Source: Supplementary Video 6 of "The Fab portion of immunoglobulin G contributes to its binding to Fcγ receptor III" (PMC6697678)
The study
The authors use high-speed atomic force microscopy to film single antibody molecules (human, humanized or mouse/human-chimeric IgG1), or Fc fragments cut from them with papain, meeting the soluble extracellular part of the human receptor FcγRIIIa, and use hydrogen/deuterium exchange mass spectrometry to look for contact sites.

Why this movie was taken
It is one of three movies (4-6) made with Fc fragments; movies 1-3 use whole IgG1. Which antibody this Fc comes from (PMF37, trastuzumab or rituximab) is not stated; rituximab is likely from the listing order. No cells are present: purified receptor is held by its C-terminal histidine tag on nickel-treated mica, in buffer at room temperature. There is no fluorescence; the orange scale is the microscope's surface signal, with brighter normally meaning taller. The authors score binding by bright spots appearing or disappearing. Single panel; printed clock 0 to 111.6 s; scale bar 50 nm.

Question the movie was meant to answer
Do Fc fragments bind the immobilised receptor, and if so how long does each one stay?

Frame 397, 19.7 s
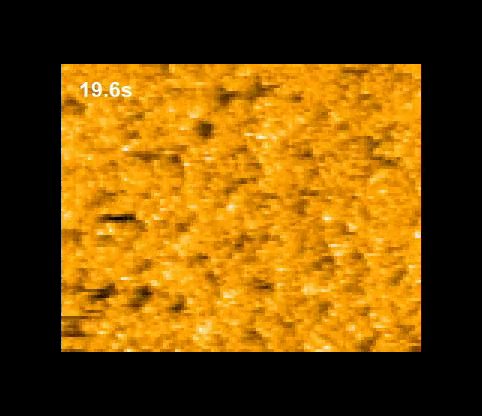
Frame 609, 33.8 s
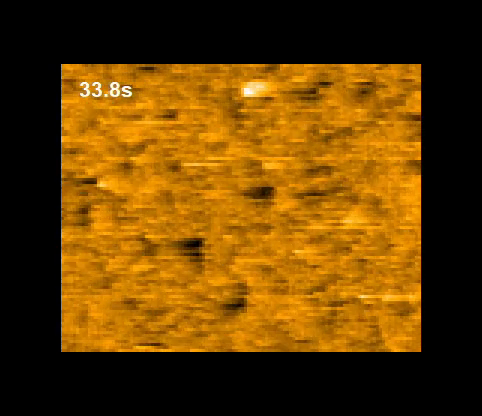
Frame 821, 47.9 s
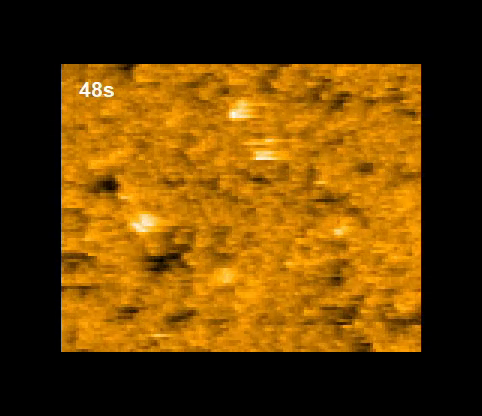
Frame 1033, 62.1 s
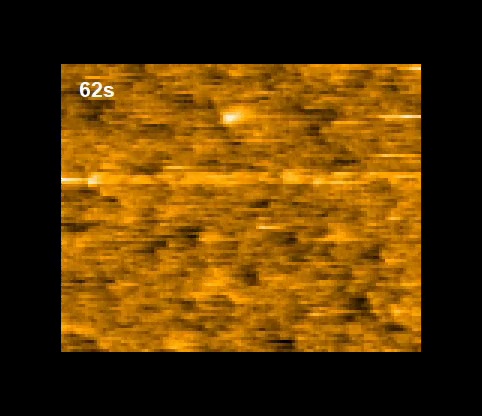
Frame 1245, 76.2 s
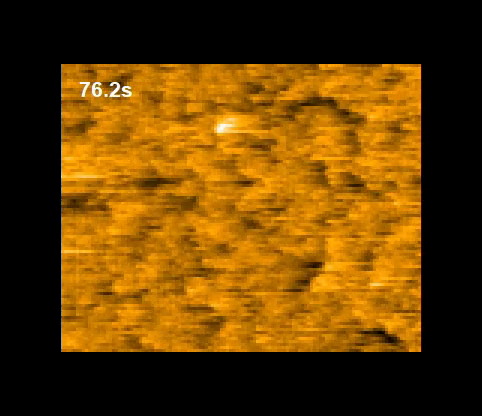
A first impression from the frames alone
Four particles appear within about 0.4 s, then leave one at a time. Seen: four new tall particles are present at 44.0 s but not at 43.6 s, when otherwise about one arrived every few seconds. They lie on well-separated scan lines, so one bad line does not explain them, and the older top particle keeps its height. Their stays then differ (about 1, 3, 8.5 and 11 s). Inference: independent docking from a well-mixed solution should rarely do this. A local pulse of Fc, a small Fc aggregate breaking up, or a brief exposure of receptors in the layer are possible. Caution: at 44.4 s the earlier lower-centre bump is not distinct beside the new spot about 11 nm from it, so one of the four could be that bump displaced, making three arrivals.

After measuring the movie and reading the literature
Four antibody fragments appear together, once
In one film of antibody Fc fragments visiting a receptor layer, four separate particles appear between two scans 0.4 s apart and then leave at different times; this burst was seen once in one film, and its cause is untested.

The cause of this event could not be tested: there are no raw amplitude or error channels, no same-sample replicate and no stated Fc concentration. What can be shown is the event itself, once, in one of six movies.

The film shows Fc fragments of PMF37 (title card) visiting a dense layer of FcγRIIIa. At 43.6 s one tall particle sits near the top and a low bump lies at lower centre. At 44.0 s four more tall particles are present, 53-107 nm apart. Signal at the four sites rises from about 2 noise SD or less to 6.2-7.7 in one step, while the older particle is steady. The lower newcomer is not the old bump moved: raw profiles show both together, though the filtered bump signal drops meanwhile. Stays were about 1.1, 2.9 and 11.2 s, plus about 8.8 s for the left particle if its hops are one molecule.

The picture itself did not obviously change. The layer does not shift and keeps its texture and spectrum. The newcomers leave separately and one moves alone, unlike copies from extra tip apexes. The top particle does look slightly narrower afterwards, so a small tip change remains possible.

Is it more than luck? For stays of at least two viewed scans, p is 0.0001-0.0007 in this movie and 0.0005-0.0039 after correcting for six movies. Counting every flicker, p is 0.04, or 0.21 corrected; with a stricter threshold only three pass. The test was prompted by the event. Without this step the movie is Poisson, so there is no wider clustering.

The sister movies are a limited control. Implanted bursts were fully recovered in 9, 7 and 5 of 12 trials in movies 4, 2 and 1, but 0 of 12 in movies 5 and 3. So longer-stay bursts are absent from three informative movies, none of them PMF37.

I favour a shared cause at about 50%, with chance at 35%. A loose cluster, protein shed by the tip and a local pulse cannot be separated; streaks just before the event fit a mobile body but occur in 14% of scans.

The paper measures how long molecules stay (Figs 1-2 and Supplementary Fig. 2) and not when they arrive. I found no report of grouped Fc landings. It is a real but single curiosity, of low general weight.

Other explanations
Chance coincidence of independent visits (about 35%). For: single post-hoc event; corrected p 0.21 when all visits count; only 3 pass at z > 6.5; movie otherwise Poisson. Against: corrected p 0.0005-0.0039 for longer stays.

Imaging artefact: setpoint, tip or multiple-tip change (about 10%). Against: shift under 1 display px; masked texture correlation 0.57, 29th percentile, and 4-scan block correlation 0.68, rank 0.29; spectrum within about 4%; top particle peak 363 before, 394 after. Tip copies should move and vanish together; these leave separately and the left one moves alone. For: unmasked correlation dips to 0.42; top particle half-height area fell from 196 to 144 px, so a small tip change is not excluded; raw channels unavailable.

Tip exposes several receptors or scatters Fc already on the layer (about 5%). For: HS-AFM tips disturb binding (PMC7496922). Against: nothing tall at the sites before, texture preserved. Untested directly.

Old bump displaced, so three arrivals: disfavoured, because bump and new spot coexist.

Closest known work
Nearest opened: PMC6697678 (source), same molecules and movie, reports how long spots stay. Left as new: only the note that four spots began in one step, once.

PMC7496922 (opened, passages): HS-AFM tips drive streptavidin off DNA origami and hinder rebinding. Same: the tip alters apparent binding. Differs: no grouped arrivals in the passages read.

PMC6981440 (opened, passages): anti-GM1 IgG forms hexameric rings on membranes through Fc-Fc contacts. Same: Fc-Fc association under HS-AFM. Differs: whole antigen-bound IgG, rings not formed in solution, no burst of separate landings.

PMC9084463 (not opened, abstract only): IgG hexamers on mica.

Searches for clustered arrivals and tip-shed protein gave no match; these cover openly licensed titles and abstracts only.

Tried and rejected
Global setpoint or tip change: no shift or layer-spectrum step. The unmasked correlation dip to 0.42 goes once the new spots are masked (0.57).

Streaks as proof of a pulse: non-specific, 14% of scans.

General over-dispersion of arrivals: rejected. The variance/mean of 1.40-1.66 comes from this step alone; without it 0.95-1.01 for longer stays.

Absence in all five sister movies as evidence: narrowed to three after implant controls failed in movies 5 and 3.

Merged old bump: 25 px link gives 3 arrivals, 20-22 px gives 4. Movie 5's 559-spot 'burst' in a check is a bad start-up scan.

A check printed nothing and a check stopped part-way; re-run as 15 and 37. Only every third or fourth file frame is kept, so some 0.2 s scans are unseen.

